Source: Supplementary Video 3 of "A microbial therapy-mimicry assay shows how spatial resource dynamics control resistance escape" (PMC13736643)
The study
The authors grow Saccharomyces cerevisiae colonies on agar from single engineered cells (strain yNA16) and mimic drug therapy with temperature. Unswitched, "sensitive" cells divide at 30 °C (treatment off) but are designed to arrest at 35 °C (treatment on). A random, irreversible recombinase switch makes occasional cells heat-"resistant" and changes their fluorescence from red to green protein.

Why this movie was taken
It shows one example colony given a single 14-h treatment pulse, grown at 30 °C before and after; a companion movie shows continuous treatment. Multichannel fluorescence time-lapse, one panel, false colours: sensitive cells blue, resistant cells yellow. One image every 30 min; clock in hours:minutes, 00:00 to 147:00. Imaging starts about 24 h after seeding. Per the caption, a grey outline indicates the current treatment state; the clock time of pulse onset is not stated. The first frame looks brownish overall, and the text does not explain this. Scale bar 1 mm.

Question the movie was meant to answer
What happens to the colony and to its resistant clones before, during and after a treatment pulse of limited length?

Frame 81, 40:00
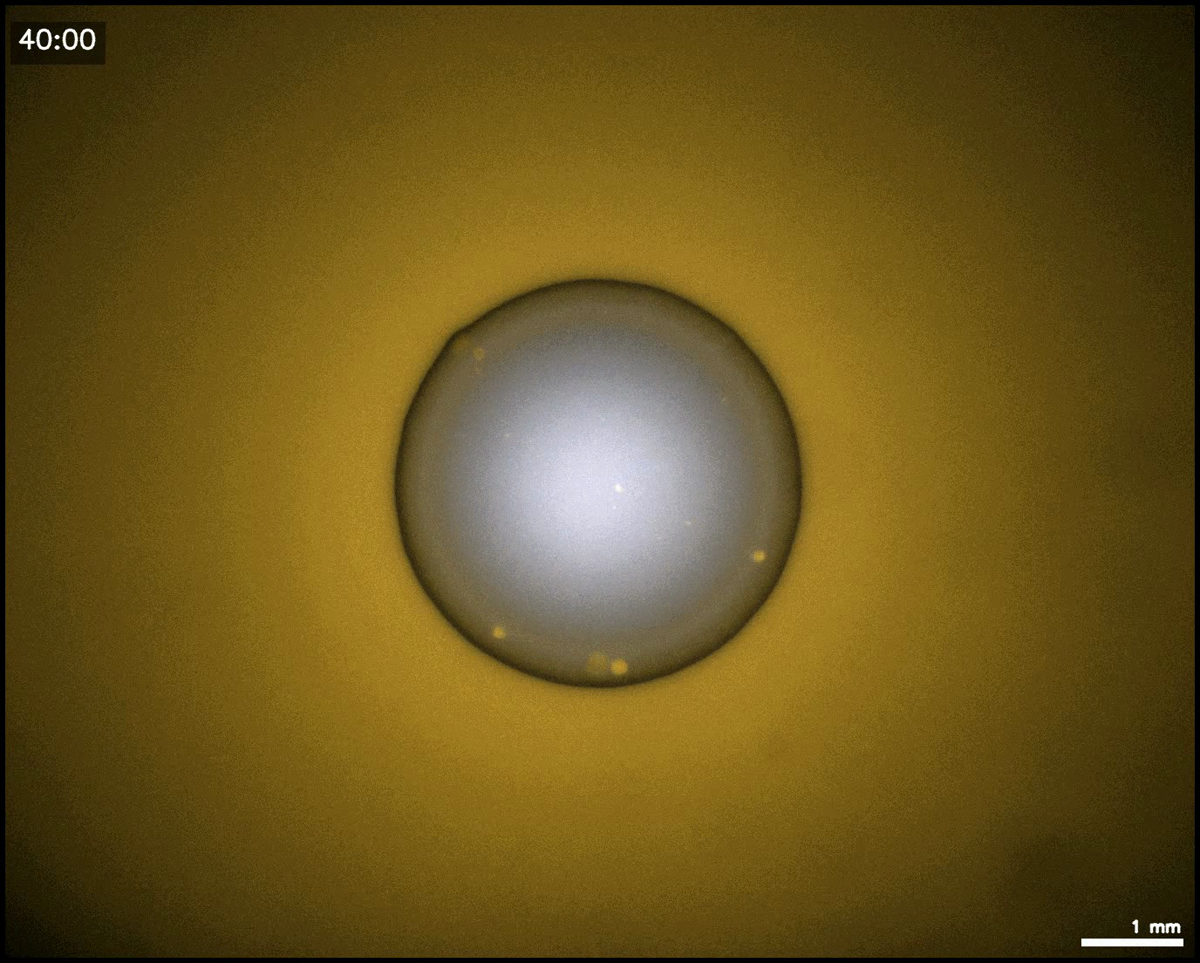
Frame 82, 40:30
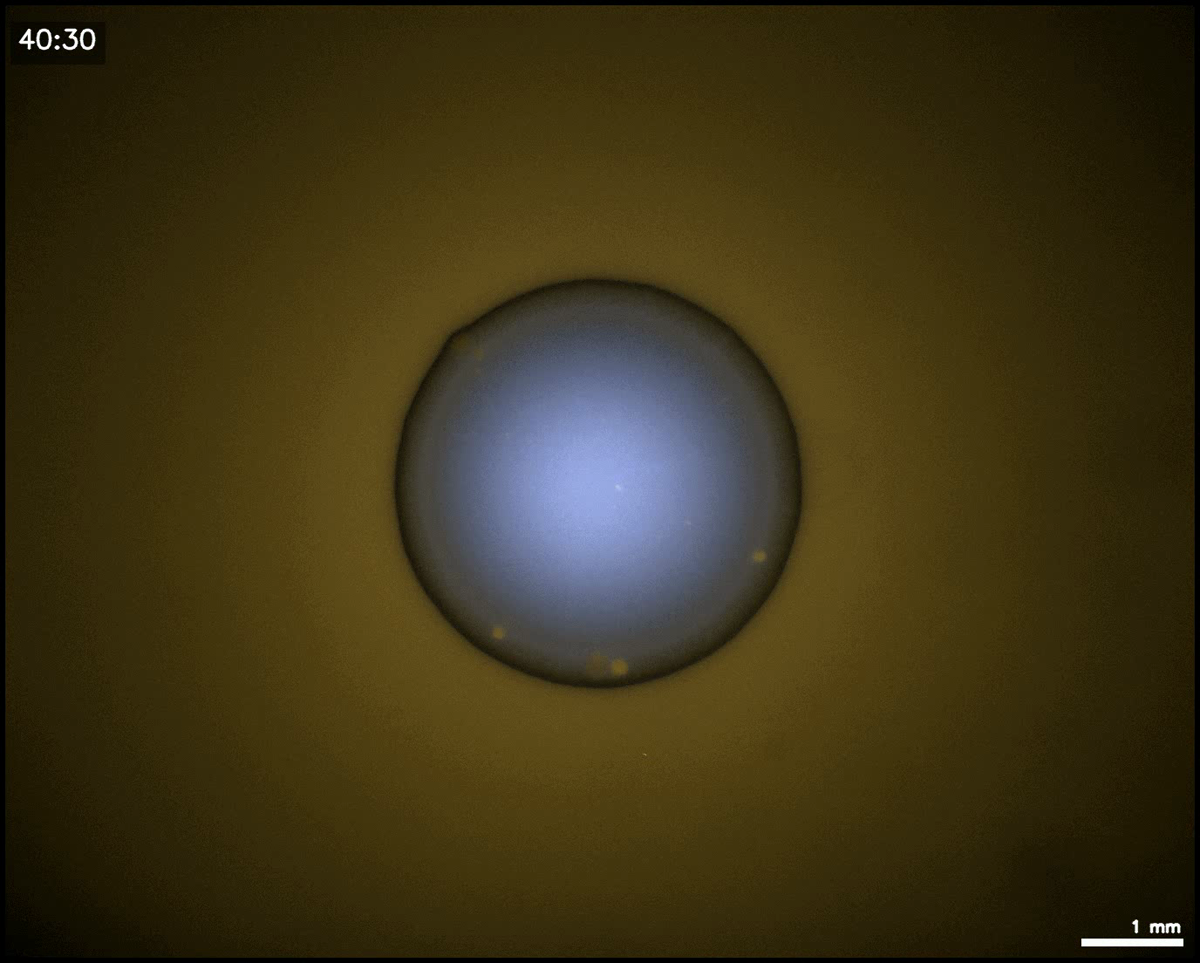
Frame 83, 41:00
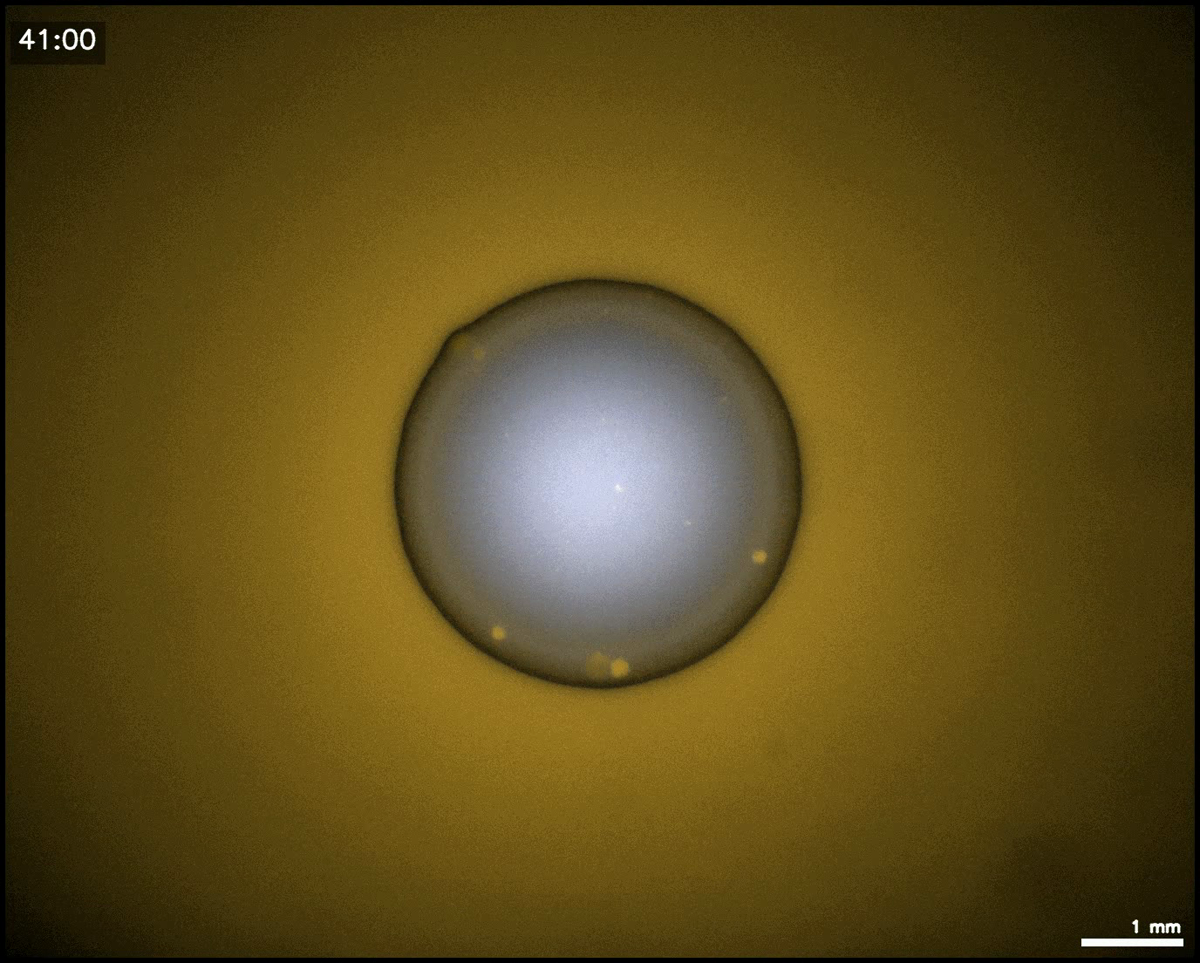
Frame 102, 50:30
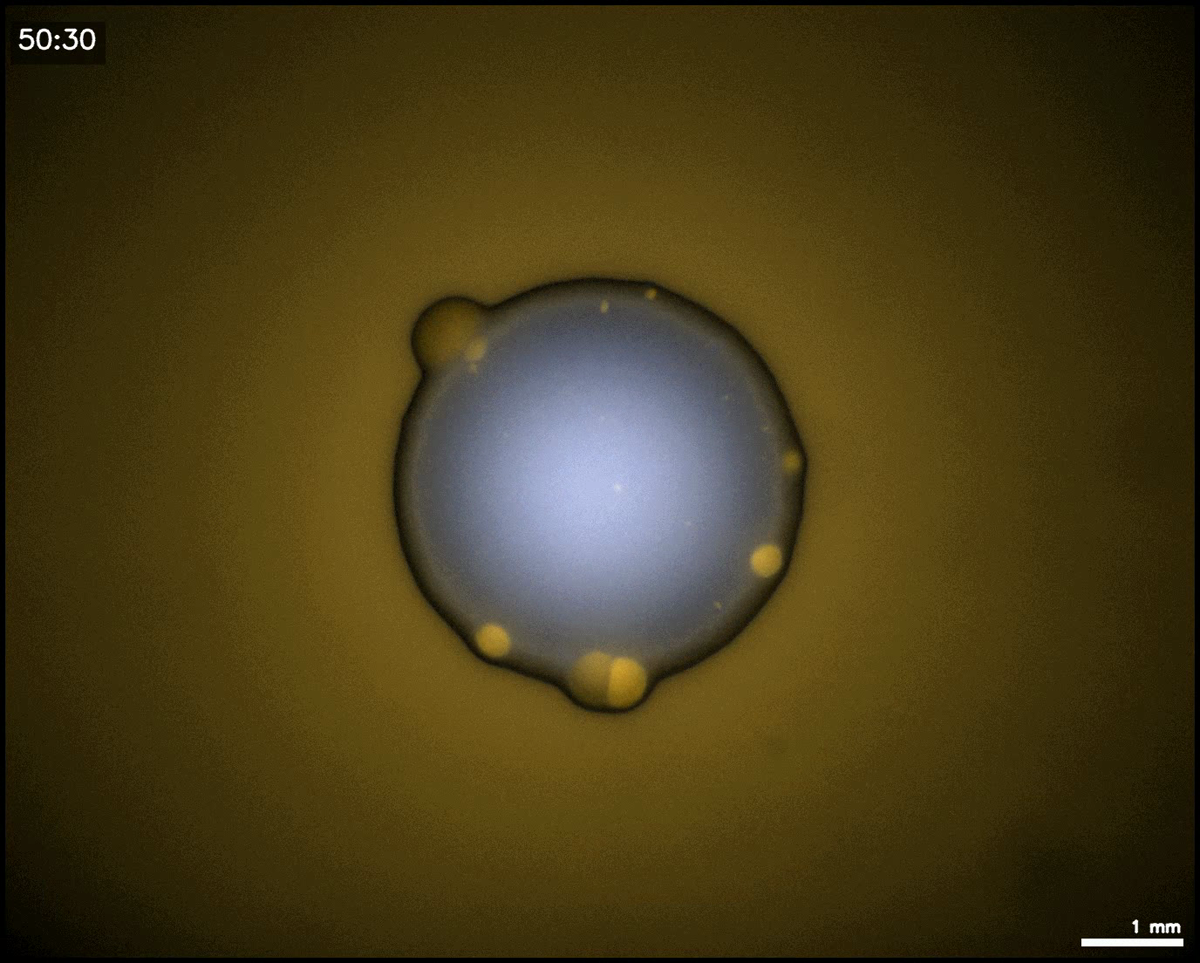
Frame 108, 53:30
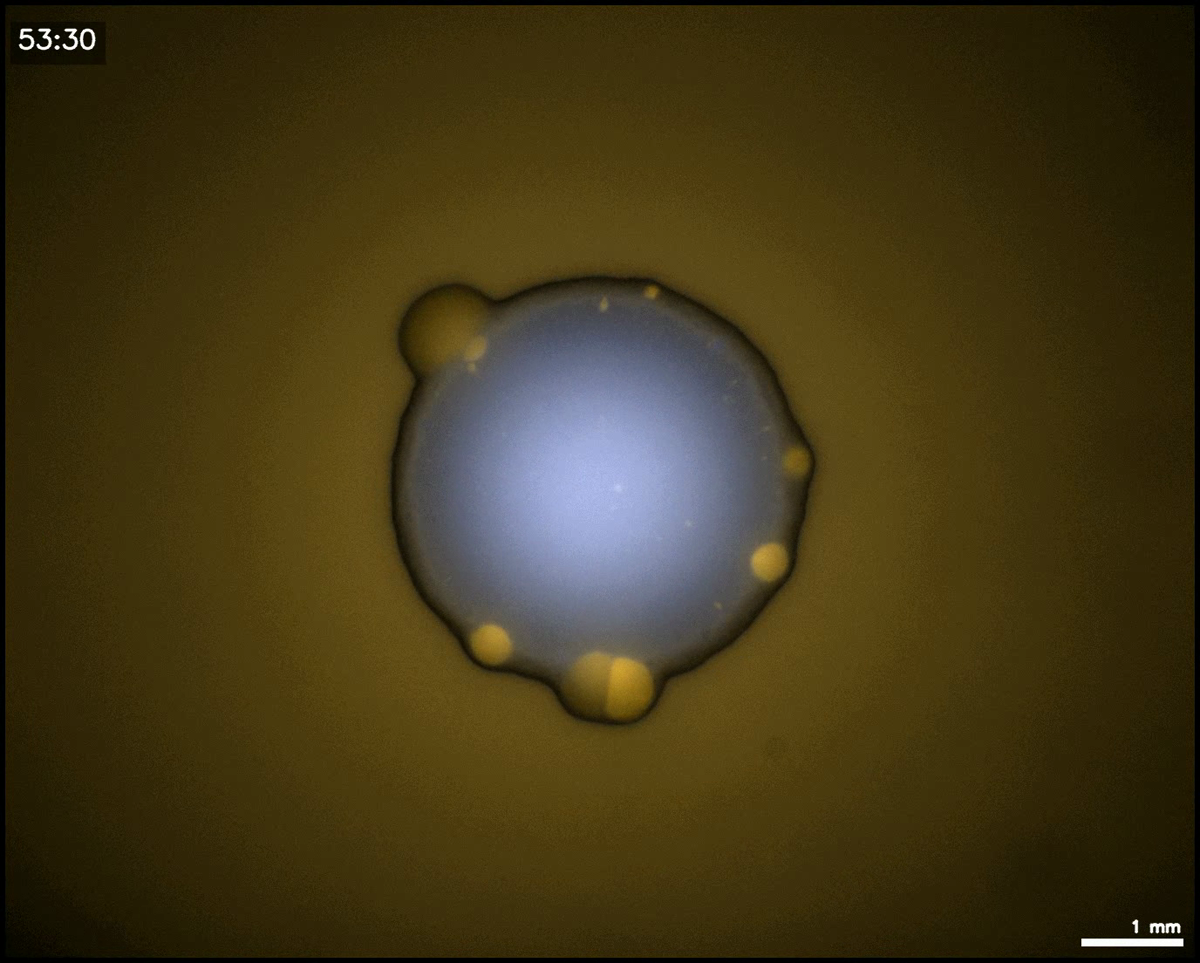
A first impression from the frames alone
The sensitive front stays stalled for 18-19 h after the heat is removed, longer than the 14-h pulse, then restarts gradually and in scallops. Seen: the treatment outline is gone by about 33:00, but clone-free edge moves only a few µm per hour until about 51:00-52:00, then speeds up to about 30 µm per hour by 60:30 with a scalloped outline. The background describes an arrest at 35 °C and does not predict such a long after-effect. Inference: either few rim cells stay viable and refound the front as patches, or many cells recover at different times (slow clearing of the block, oversized cells, re-entry delay). The two differ greatly in the bottleneck they impose on the sensitive population.

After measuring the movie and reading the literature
Heat-stalled yeast edge restarts late and unevenly
After a 14-hour heat pulse the non-resistant edge of one yeast colony stayed almost still for about 16-17 more hours, as the paper itself plots, and then restarted with a wavy outline whose cause, whether few surviving cells or staggered recovery, was not tested.

The cause of the delay is untested: no viability count, single-cell record or temperature trace is available. What can be measured is the edge.

In this colony the outline marking heat disappears at 33.0 h (nominal end about 32 h). The non-resistant rim then creeps at roughly 2-3 um/h until about 46-48 h, and speeds up to 34 um/h by 60 h. The lag is 16.1-16.9 h after the outline goes off, so the first reader is right to within an hour or two. A late restart is seen in 4 of 4 pulsed colonies, no stall in the one untreated colony, and no restart through 70 h in the one continuously heated colony.

This headline belongs to the paper. Its text names a substantial regrowth lag and Supplementary Fig. 1a plots the same stall and ramp for 12 colonies. Comparing that figure's two panels already shows a longer lag after 14 h than after 7 h, although the model uses one fixed lag of 11 h. My movies agree: 11-13 h after the 6.5 and 9 h pulses, 14-17 h after 11.5 and 14 h, with no difference between the last two.

The uneven restart is real but smaller than I first reported. My earlier roughness values were inflated by neighbouring resistant clones. Measured within clone-free arcs, roughness after 200 um of advance is 17.0 um after 14 h (one arc), 13.3-20.2 after 11.5 h, 7.8-12.6 after 9 h and 4.0-9.5 after 6.5 h. Untreated arcs at comparable radius have 0.8-4.7 um in five of six cases but 8.6-11.9 in the sixth; continuous-heat arcs have 3.5-10.4. So only the two longest pulses stand clear. Of ten bumps in this movie, six are clone bulges, two are near specks, and two are without any visible clone. Supplementary Fig. 8g pictures wavy edges under pulsed schedules without comment.

Staggered recovery of arrested cells is the likeliest reason. The heat block disrupts CDC26, and other yeast arrests lose colony-forming cells within 9 h. A severe survivor bottleneck is not supported: the measured rim all restarts within about 4 h, and bump number does not fall as pulses lengthen in any way that would show founders. Growth instability is an open rival. Plating rim cells during the lag and mixing two neutral colours of sensitive cells would decide it.

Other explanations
1. Many cells recovering at staggered times versus few survivors: not separated. Staggered recovery about 45%, few survivors about 15% (together the 60% above).
2. Front instability: a nearly even restart whose small bumps grow because protruding parts get more nutrient. For: roughness grows with advance (2.3 to 19.0 um); untreated arcs also roughen with radius (to 5.7-15.4 um at about 4.1 mm). Against: untreated arcs need much more advance. 20%.
3. Clone bulges or hidden clones. For: 6 of 10 bumps are on visible clones and 2 more are near specks; colour does not exclude buried clones. Against: lobes at 159 and 187 deg, and clone-free arcs of the 11.5 h movie. Explains most gross scalloping here; as the whole explanation of uneven sensitive restart, 10%.
4. Slow cooling. Against: the paper describes automated temperature control and lag differs with pulse length in the same kind of assay. No temperature trace was seen. 5%.
5. Edge pinning or tracking/display effects. Two trackers agree on the stall and lobes are visible by eye, but the first roughness figures were an analysis artefact. 5%.

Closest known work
PMC13736643 (source, opened): reports and plots the lag and pictures wavy edges; left over is only a measurement of uneven restart and of a lag that is longer after longer pulses, in one colony per dose.
PMC10130656 (opened, selected passages): nearest outside paper that I opened. Yeast cdc-ts arrests of hours give ribosome loss, cytoplasm dilution and fewer colony-forming cells by 9 h. Same logic; differs in liquid culture, 37 C, other genes, no colony front and no lag measurement in the passages read.
Not opened, abstracts or openings only: PMC12642563 (yeast arresters and recoverers with variable lag), PMC6510831 (lag duration and cell-to-cell variation), PMC6513619 (bacterial front pinning by patchy surfaces), PMC8517191 (cell-cycle re-entry heterogeneity, review), PMC8517191's topic is not yeast fronts; PMC9789051 (yeast colonies with synthetic mutations).

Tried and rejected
First roughness values (8.4, 11.0, 22.1, 35.4 um by dose) are withdrawn: the filter ran over the full outline and leaked clone bulges into neighbouring arcs. In-arc values are about half for the main movie, overlap between 14 h and 11.5 h, and for 6.5 h overlap both controls.
The statement that lag rises steadily with pulse is narrowed: 11.5 h gives 13.9-16.9 h depending on fit window.
The claim of four clone-free lobes is narrowed to two; footprint colour failed its own check at 282 deg.
Dark-ring tracker failed on the untreated movie and parts of the 9 h and 11.5 h movies; replaced by an outer-gradient tracker, whose untreated values after about 66 h are discarded because the edge leaves the frame. The 80-um crossing time was not used as a dose measure because the front creeps after short pulses and 41% of angles in the 11.5 h movie are censored. Bootstrap intervals are within one colony. A one-frame brightness dip at frame 82 leaves the edge in place by eye.

